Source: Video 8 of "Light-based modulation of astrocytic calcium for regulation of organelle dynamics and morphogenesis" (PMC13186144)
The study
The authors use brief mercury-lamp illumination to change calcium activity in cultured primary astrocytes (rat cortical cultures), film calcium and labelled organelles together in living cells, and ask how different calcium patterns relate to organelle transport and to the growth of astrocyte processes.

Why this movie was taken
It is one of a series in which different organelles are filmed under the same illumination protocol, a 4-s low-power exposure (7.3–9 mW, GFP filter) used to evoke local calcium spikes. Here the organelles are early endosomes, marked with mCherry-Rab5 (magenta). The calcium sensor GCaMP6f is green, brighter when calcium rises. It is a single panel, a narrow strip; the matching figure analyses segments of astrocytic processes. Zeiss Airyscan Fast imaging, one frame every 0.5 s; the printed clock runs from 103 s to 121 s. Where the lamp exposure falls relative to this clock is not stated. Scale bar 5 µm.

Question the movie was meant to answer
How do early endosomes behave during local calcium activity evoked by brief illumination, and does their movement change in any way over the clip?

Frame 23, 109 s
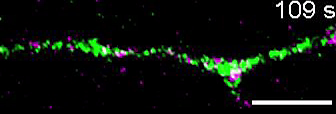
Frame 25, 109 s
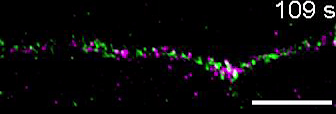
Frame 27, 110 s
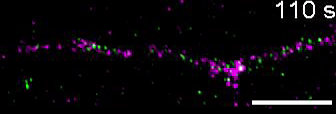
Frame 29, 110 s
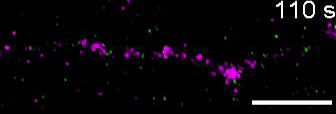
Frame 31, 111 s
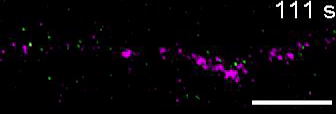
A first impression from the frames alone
Calcium spikes rise within half a second over 20 µm and are gone in about 1.5 s, unusually fast for an astrocyte. In the frames, GCaMP6f goes from scattered specks to outlining about 20 µm of process in one sample. It falls to about 40% in the next sample, is at rest about 1.5 s later, and repeats about 5 s after the first rise with no front caught. From established knowledge, IP3-driven astrocyte events usually rise and fall over seconds. Inference: the trigger may be fast, such as membrane calcium entry or an electrical event, or near-synchronous release along the ER. A thin neurite in the culture would also behave this way, so the cell identity of this strip deserves a check. The surroundings staying dark does not by itself exclude direct excitation of the sensor, because only the cell contains it; the staged decay and the repeat argue against a 4-s lamp pulse.

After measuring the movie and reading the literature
Brief calcium flashes in thin astrocyte processes
A thin process in an astrocyte culture twice lights up with calcium within one half-second sample and fades in about 1.5 seconds; similarly brief flashes occur in five other films of the paper, so speed alone does not point to an electrical event or a wrong cell.

What is untested comes first. Nobody measured voltage, calcium entry, IP3R dependence or cell identity in this strip, and 2 Hz imaging cannot separate a quick wave from simultaneous release. What follows is about whether the speed itself demands an unusual explanation.

The pixels are as described. Video 8 holds 36 samples. Twice, 5 s apart, green jumps from baseline to peak in one sample and returns in 1.5-2 s: 84, 31, 9, 0.7 and 50, 22, 2.4, 0.4. Half-peak onset is in one sample along 20.9 µm in both, although the second spike is weak at the far left. Background stays dark. Saturation and a black display floor mean the decay shape should not be trusted.

Speed is not peculiar to this strip. Among eight spikes in the three sister strips, six have half-width of 1 s or less, and four rise in one sample. Video 9 matches best, three of three; Video 10, a wider process, is slower, with none of two. Video 1 has 36 resting events with median half-width of 1.25 s, though some last longer. In the Video 5 control, one resting spike in a thin process rises in one sample and lasts 1 s. So such speed occurs without the lamp, in both movies with a resting panel.

The missing front may be a sampling limit. Two of eight sister events show a clear front, about 26 µm/s. A wave at that speed starting mid-strip would fill Video 8 within a sample. That is an inference: no start point was seen, and four of the eight sister events also show no resolved front. Near-synchronous release remains open.

The origin is inferred from the authors' tests. Evoked local activity is lost with 2-APB and is not raised in IP3R triple knockout; event rate in calcium-free medium is not different, with only five experiments. These argue against membrane entry as the main source for evoked events as a group, not for each fast spike. One broad resting event in knockout cells goes against complete IP3R dependence, and a review reports fast-onset events in vivo that survive IP3R2 loss. The culture is a passaged astrocyte preparation, which makes a neurite unlikely but not excluded.

The paper already shows these brief spikes in Fig 1A and plots those linked to Video 8 as narrow peaks in Fig 3J. I found no reported half-width or front speed. The nearest outside comparison is about 2.7 s for fine-process events; the sensor is fast enough.

Verdict: a true observation of an ordinary event already displayed in the source paper. Fast line scans would settle the front.

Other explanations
1) Near-synchronous release at several ER sites, no single front: about 0.12. For: 2 of 2 V8 spikes and 4 of 8 sister events show no resolved front. Against: clear fronts in 2 of 8. Cannot be separated from a fast wave at 2 Hz.
2) Membrane calcium entry or an electrical trigger: about 0.09. For: one-sample rise in V8; review evidence that fast-onset events in vivo are not reduced by IP3R2 knockout (PMC8533159); residual TKO event. Against: authors' Ca-free and TKO data, which are not speed-sorted; two visible fronts of about 26 µm/s, far slower than electrical spread. No voltage test exists.
3) The strip is a neurite: about 0.07. For: no identity marker; the spiking thin process in V5 was not traced to its soma either. Against: passaged AWESAM culture in HBEGF medium; brief events inside a whole-cell stellate astrocyte mask in V1. No staining was checked.
4) Lamp, display or video artefact: about 0.02. Against: rise confined to the process, flat off-process green, staged decay, brief events in resting panels. Saturation and display floor do distort decay.

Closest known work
Nearest: PMC13186144 (opened), the source paper. It shows the same spikes (Figs 1A, 3J) and tests their origin; what is left as new is only the measured half-widths and the two front speeds, which I did not find reported there.
PMC6726244 (opened, passages): spontaneous events in fine astrocyte processes, FWHM about 2.7 s, reproduced by an IP3R release model; organotypic hippocampal cultures are the experimental setting named; GCaMP6f gives shorter model signals than GCaMP6s. Same: brief release-driven events. Differs: V8 is several times shorter and over 20 µm rather than submicron domains.
PMC8533159 (opened, passages): review of fast-onset astrocyte microdomain events in vivo; "fast" is latency within 100 ms, not duration, and influx is proposed.
PMC5138832 (opened, passages): 1 and 3 ms rise and decay of GCaMP6f_u are 9 and 22 times faster than GCaMP6f, implying about 9 and 66 ms for GCaMP6f in vitro at 37 °C, so the sensor allows a 1-s transient.

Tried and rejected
Lamp flash: rejected, off-process green flat. Duplicate frames: removed. Front in V8: none in 10 segments; the same measure finds fronts in V7 event 1 and V10 event 1, so the V8 null means faster than about one sample, not simultaneous. V5 post-lamp event at sample 128: its FWHM of 1.5 s is invalid because the window includes the next event, leaving 5 usable (0.5, 0.5, 1.5, 1.5, 1.0 s). V5 TKO local 'event' covers 5 pixels and is treated as noise. V1 medians mix process and soma events at a 5-SD threshold. Corrected from the first version: one-sample rise is not the rule in V5 or V10; spike 2 is weak at the left end; the 2.7 s data are not described as slices. Searches for fast submembrane events, focal/expanded transients and wave speed in processes gave no closer paper.

